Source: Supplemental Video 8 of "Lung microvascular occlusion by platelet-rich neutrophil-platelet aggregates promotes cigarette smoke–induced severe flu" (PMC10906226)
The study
The authors expose male C57BL/6J mice to cigarette smoke or room air for 4 weeks, then give influenza A virus (PR/8/34 H1N1) or saline through the nose, and use intravital two-photon microscopy of the lung in live, anaesthetised, ventilated mice to examine blood cells and blood flow in the small vessels.

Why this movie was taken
It is one of the examples from a smoke-exposed, infected mouse, imaged at day 4 after infection. One cropped field of view is shown, as a single panel. Purple is FITC-dextran given intravenously (vascular dye, microcirculation); red is anti-Ly6G antibody (neutrophils); green is anti-CD49b antibody (platelets). All colours are pseudocolours or enhanced. Erythrocytes are unlabelled and can appear as dark cells within the dye. Images are 2D time series; the printed clock runs from 0.0 to 2.3 min in the usable frames. The scale bar is unlabelled here; the matching figure panel gives 20 µm.

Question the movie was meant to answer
How do neutrophils and platelets in the lung microcirculation behave over minutes, and do they interact with one another?

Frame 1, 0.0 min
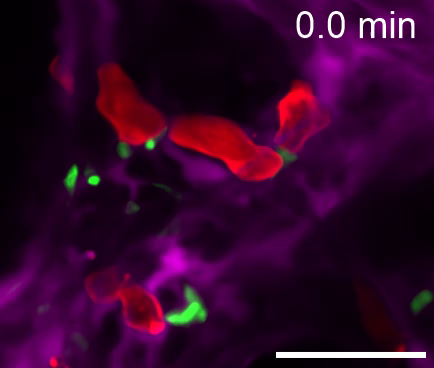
The alveolar capillaries form a dense mesh around air sacs, and many segments are narrower than a neutrophil, so neutrophils must deform to pass and normally linger there even in healthy lung. Platelets, about 2 µm across in mice, usually slip through with the erythrocytes. Influenza inflames the epithelium and neighbouring endothelium, and smoke may add to this; activated endothelium and stiffened neutrophils can lengthen that stay, while P-selectin on activated platelets can bind PSGL-1 on neutrophils. The movie tests whether these cells pass, stop or hold one another.

At this moment several neutrophils occupy the microvessels, three of them nearly end to end along the edge of a dye-free region that is probably airspace. The middle one is drawn out to roughly 15 µm by 6 µm, as expected of a cell moulded to a capillary, though a crawling neutrophil can also elongate. Platelets appear singly at the neutrophils' margins, including one at the junction of two neutrophils, and a larger CD49b-positive cluster, about 5 µm across, abuts the tip of a lower neutrophil. Dextran still fills the surrounding vessels, with dark gaps that may be erythrocytes. One optical plane cannot separate adhesion from chance proximity, or arrest from transit; persistence over time will help.

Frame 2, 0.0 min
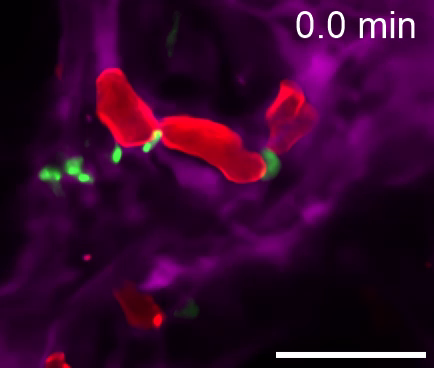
The three upper neutrophils hold their places while blood is presumably still moving around them, which favours retention over free transit. The clock still reads 0.0 min, so only seconds at most have passed, and a neutrophil squeezing slowly through a capillary would look the same.

Platelets stay with them. One remains under the left neutrophil, another now reaches the junction between the left and middle cells, and the CD49b signal between the middle and right cells is a clearer body about 2.5 µm across, consistent with one platelet or a very small group. Platelets carried freely by flow would probably have left, so tethering to neutrophil or endothelium is plausible, though replacement by new platelets cannot be excluded.

The lower neutrophil and its neighbouring platelet cluster dim together without separating, most likely because breathing or heartbeat shifted the tissue relative to the focal plane. That shift also makes the changed platelet grouping farther left ambiguous: aggregation is not established.

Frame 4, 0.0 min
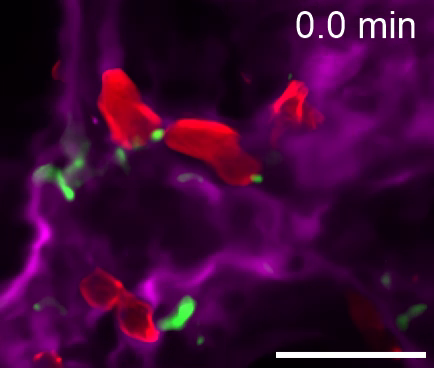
The neutrophils are still retained, and most platelets beside them stay too. A CD49b-positive body stays at the junction of the left and middle neutrophils, making a chance passage less likely and tethering more so, although successive platelets could occupy the same site. At the middle neutrophil's far tip, the larger CD49b body fades and a smaller, platelet-sized spot remains. Less than 2 s have passed and the whole dextran pattern has shifted, so a tilt out of plane explains this better than detachment, and platelet turnover is not established. The right neutrophil thins into folds, either by ruffling its membrane or because the plane now cuts its edge.

The lower neutrophil and its cluster return bright and still side by side, supporting a focal shift as the cause of their earlier dimming. Ly6G now outlines two bodies joined at a waist, either two touching neutrophils or one constricted in a capillary.

Farther left, platelets keep changing shape and arrangement around one site, consistent with a loosely held group jostled by flow or sliced at different depths; growth is not established.

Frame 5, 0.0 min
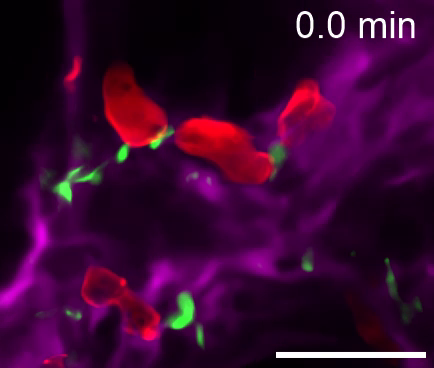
The three upper neutrophils are still retained with platelets at their margins, and these contacts now look deformable rather than fixed. They shift together by about 1 to 2 µm while the lower neutrophil barely moves, more like local tissue motion than three cells crawling in step. At the junction, the CD49b-positive body changes from a round spot to a strip along the left neutrophil's edge, reaching toward the middle cell. A tethered platelet reoriented or stretched by flow would do this, as could a second platelet arriving; the overlap with Ly6G does not prove binding.

The larger CD49b body reappears between the middle and right neutrophils as the right cell fills out, as expected of one body carried out of and back into focus.

The lower neutrophil's waist lengthens into a continuous bridge, leaning toward one constricted cell. Its platelet cluster bends but stays nearby, while platelets farther right change position or shape, so their retention is less clear.

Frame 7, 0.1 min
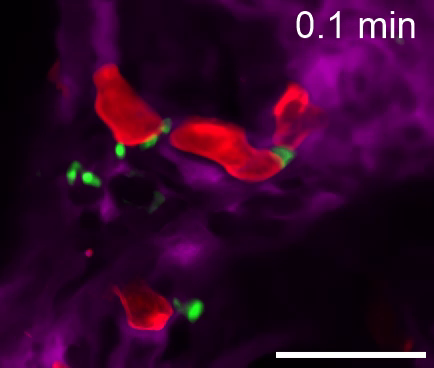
The same neutrophil–platelet groupings survive a tissue shift, which strengthens the case for retention. The left neutrophil and its adjoining platelets dim together, then reappear in nearly the same arrangement: one platelet beneath the cell and CD49b signal along its edge toward the middle neutrophil. The CD49b body between the middle and right neutrophils now sits wedged against both, so it could bridge them, though one plane cannot prove binding. The middle neutrophil is back to about 16 µm long, its length at the start, after measuring about 14 µm partway through the shift, so the apparent shortening was a different slice rather than deformation.

The lower neutrophil shows only one tapered lobe. Its other lobe more likely left the plane than retracted, because the surrounding dextran pattern changes too. Its platelet cluster looks smaller but stays close. Dye and platelets farther right vanish together, so this is not evidence of lost perfusion.

Below the left neutrophil, faint CD49b signal edges a dark oval about 6 µm long, perhaps an erythrocyte with platelets beside it; NK cells also carry CD49b (PMC3176312).

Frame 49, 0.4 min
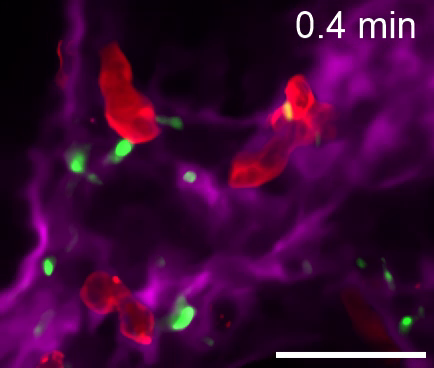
The middle neutrophil is advancing steadily along its capillary while its neighbours stay. Its rear withdraws from the left neutrophil little by little, about 10 µm in some 23 s, and its front comes to overlap the right neutrophil. About 0.4 µm/s is two to three times the median crawling speed reported in control mouse lung (9.6 µm/min), yet hundreds of times slower than blood there, about 200 µm/s (PMC11615809). Its continuous progress makes crawling likely, though blood pressure may help push a cell wedged in a tight capillary.

A CD49b-positive body at the middle cell's front moves with it, about 6–7 µm, through successive breathing-scale shifts. This shared, gradual movement favours a platelet bound to the neutrophil.

The platelets at the old junction did not hold the two neutrophils together. CD49b signal stays on the left neutrophil, as a spot or strip at its tip and beneath it, where the patch has grown from about 2 to 4–5 µm², as if another platelet joined or the first one spread.

The lower neutrophil's second lobe is back and its platelet cluster remains, supporting focal loss rather than retraction.

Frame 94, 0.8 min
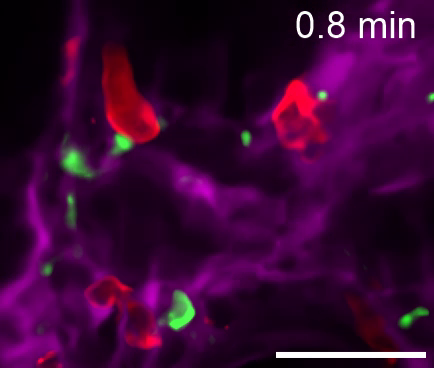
The middle neutrophil has kept advancing at about 0.4 µm/s and, by about 0.7 min, has drawn its rear up to the right neutrophil, where both seem packed together. The stretch it occupied stays clear through every breathing-scale shift, so loss of focus alone is unlikely. The folded, multilobed Ly6G signal at the right neutrophil is probably both cells pressed together, although its area falls to about 45 µm², so part of one must lie out of plane or have gone on.

Platelets show both holding and release. One patch stays beneath the left neutrophil. At that cell's tip, a platelet comes away at about 0.5 min and creeps roughly 8 µm in 12 s along the stretch the middle neutrophil vacated, then stops in the gap, touching neither neutrophil. That is far slower than free blood flow, so it was probably rolling on endothelium, or carried by sluggish flow, before it attached. Another platelet rests on the right neutrophil's outer margin, where overlapping CD49b signal has gone; movement or replacement could explain this.

The lower neutrophil and its cluster remain paired. The platelet group farther left also persists, without clear growth.

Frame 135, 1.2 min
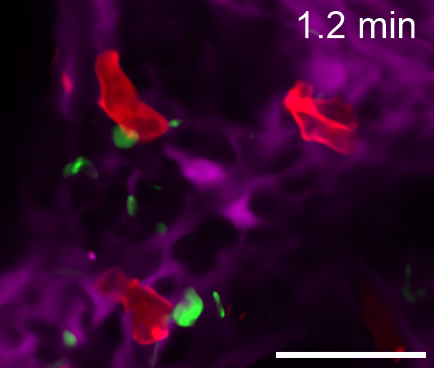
The microvessels now hold a stable set of cells: about 24 s have passed, the middle neutrophil's advance has ended, and no other neutrophil has followed it. The left neutrophil keeps its elongated shape, and only its front has tapered forward, by about a micrometre. The platelet patch beneath it is still about 4–6 µm², larger than the 2 µm² at the start, and has outlasted many breathing-scale shifts, so tethering is more likely.

At the right neutrophil, Ly6G outlines several compartments separated by bright seams. In several views these are two parallel lobes, as expected of two cells' membranes pressed together, but the whole outline, about 40 µm², is no larger than the left cell, so one folded cell, perhaps bent across a capillary branch, fits as well. The middle neutrophil's fate stays open.

The platelet in the gap keeps its place within about 1 µm whenever it returns to focus, which supports attachment to endothelium.

The lower neutrophil's platelet cluster remains about 5 µm across, without clear growth; a thin platelet just beyond it may be a new arrival. It seems held rather than streaming, and flow could be stretching it.

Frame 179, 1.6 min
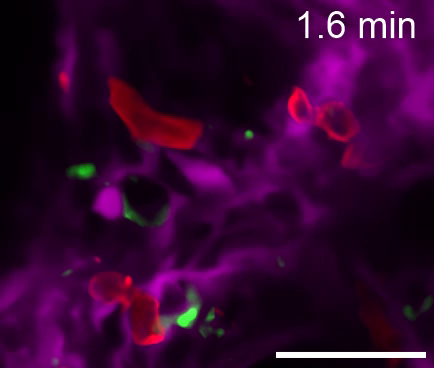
Two neutrophils start to move. At about 1.3 min the Ly6G signal at the right neutrophil draws out into a thin thread, and a separate neutrophil then appears some 8–10 µm below it and returns to view in most breathing-scale cycles. The right signal's area falls from about 40 to 20 µm², so the packed signal was probably two cells, and one, perhaps the middle neutrophil, has squeezed on through a narrow branch. The departing cell carries almost no CD49b signal. The remaining Ly6G is a chain of rounded compartments with narrow waists, as expected of a constricted neutrophil.

The left neutrophil's front advances about 4–5 µm into the vacated stretch, while a neighbouring dye-filled segment keeps its position. About 0.2 µm/s is close to crawling speeds reported in lung (PMC11615809), though a slow push by blood pressure would look similar. CD49b signal beneath it shifts less than the front, so the platelet may be slipping along its surface.

The lower neutrophil stays; its cluster changes shape without clear growth.

The dark oval below the left neutrophil shows a CD49b rim in repeated cycles. A continuous curve on a 6 µm body makes an NK cell more plausible, although platelets wrapped around another cell could also produce it.

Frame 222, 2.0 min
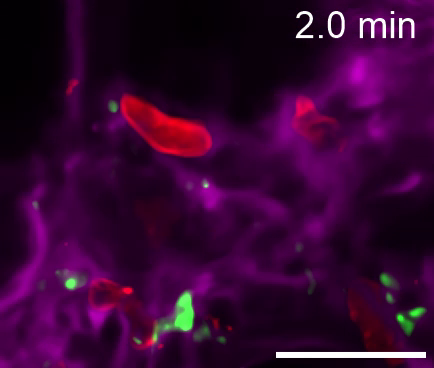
The neutrophil that lies below the upper row becomes coated with platelets, the best evidence so far for neutrophil–platelet binding here. It carried almost no CD49b signal when it first came clearly into view at 1.7 min. CD49b-positive bodies then build up at its ends and lower margin, from about 2 to 9–10 µm², covering roughly half of its outline by 1.9–2.0 min, while CD49b signal elsewhere does not brighten. Platelets arriving and sticking to its surface would do this, whether caught from blood that still flows past or met on endothelium.

Its coming into view, apparent lengthening from 11 to 17 µm and fading within about 2 s repeat with the breathing-scale cycle, as expected of a tilted cell sliced at different depths. From 1.9 min it returns to nearly the same place, so it is held, not carried off by flow; only a faint Ly6G blur is in plane now.

A CD49b rim recurs in matched phases, lately around a dark space against the left neutrophil's underside, so a CD49b-edged body persists nearby, though perhaps not the same one.

The left neutrophil has slowed, its front advancing perhaps 1–2 µm. The lower neutrophil and its cluster remain paired, without proven growth.

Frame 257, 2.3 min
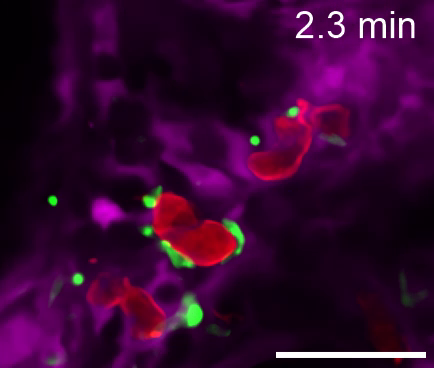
The left neutrophil finally leaves, while the platelet-coated neutrophil stays and keeps its platelets. At 2.2 min the left cell, which had barely advanced for seconds, slides about 15 µm in 6 s and comes to lie curved against the right neutrophil, where the middle cell had gone. It is followed through the dim views between, so it is very likely the same cell. At about 2.5 µm/s it moves several times faster than the middle neutrophil did, yet still far slower than blood. A passive push once it came loose is more likely than crawling. CD49b spots lie beside it on the way.

The coated neutrophil reappears in each breathing-scale cycle and returns to within about 2 µm of the same place from 1.9 to 2.3 min. Its apparent 8–10 µm shifts within one cycle are changes of slice. CD49b still covers about half of its outline, so the platelets are firmly held, and its two-lobed shape suggests squeezing at a capillary bend.

Platelets beside the dye-filled segment below the left cell's old position were not carried along, suggesting attachment to endothelium.

The lower neutrophil and its cluster remain paired, without clear growth. Lasting retention, slow advance, sudden release and stable platelet coating thus coexist.

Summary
Lung capillaries are often narrower than neutrophils, so these cells must deform to pass, and slow transit lets platelets meet them. At 0.0 min three neutrophils lay nearly end to end beside probable airspace, with platelets at their margins. The middle cell advanced steadily at about 0.4 µm/s until it packed against the right neutrophil by about 0.7 min, with a CD49b body moving at its front. At 1.3 min a nearly platelet-free neutrophil, perhaps the middle one, emerged below that pair. From 1.7 to 1.9 min platelets built up on a neutrophil there, probably the same cell, until they covered about half of its outline; it then stayed in place, coated, to 2.3 min. The left cell held for over a minute, crept 4–5 µm by 1.6 min and then slid about 15 µm in 6 s at 2.2 min. The lower neutrophil and its platelet cluster stayed throughout; the cluster blinks as tissue moves through focus and shows no steady growth. Retention, slow advance, sudden release and platelet coating therefore coexisted within one small network.

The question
Partly answered. Neutrophils behave unequally over minutes: one stays (all frames), one advances continuously (0.1 to 0.7 min), and one holds, creeps and is then released (1.2 to 2.3 min). Platelets also differ: some remain beside neutrophils, one crept along a vacated stretch and then held a site (0.5 to 0.8 min onward), and others turn over. The best evidence for interaction is the build-up and persistence of platelets on one neutrophil (1.7 to 2.3 min), with a CD49b body travelling at the middle cell's front (0.0 to 0.4 min) as support. Each breathing-scale cycle makes deeper cells seem to move by 8–10 µm, so only positions at matched phases count as movement. The lower pair shows lasting proximity, though both could be attached to endothelium. The link between the middle cell and the coated cell is probable, not proven. The movie cannot identify the adhesion molecules, show that platelets cause retention, or separate the effects of smoke and virus without comparison mice.

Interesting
1. One neutrophil goes from almost bare to about half covered by platelets in roughly 15 s, and then stays put. Coating may help arrest it, or a stalled cell may simply collect passing platelets. Binding is fairly likely; the order of cause is unknown. Blocking P-selectin or PSGL-1 while tracking coated and bare neutrophils in fast volumes would test this.

2. A dark body about 6 µm across shows a CD49b rim in repeated cycles from 1.3 to 1.7 min, and a rim later lines a dark space against the left neutrophil. It could be an NK cell, which anti-CD49b labels more faintly than platelets (PMC3176312), or a Ly6G-negative leukocyte wrapped by platelets. I am unsure which. Adding CD41 for platelets and NK1.1 for NK cells would decide.

3. A platelet crept into the stretch the middle neutrophil vacated, and dextran signal there rose between about 0.7 and 1.4 min while a nearby vessel stayed steady. Wedged neutrophils may divert local flow, which returns slowly after they move on. Confidence is low, because a slow focus change could also raise dextran. Tracking labelled erythrocytes with fast line scans before and after a neutrophil leaves would test it.

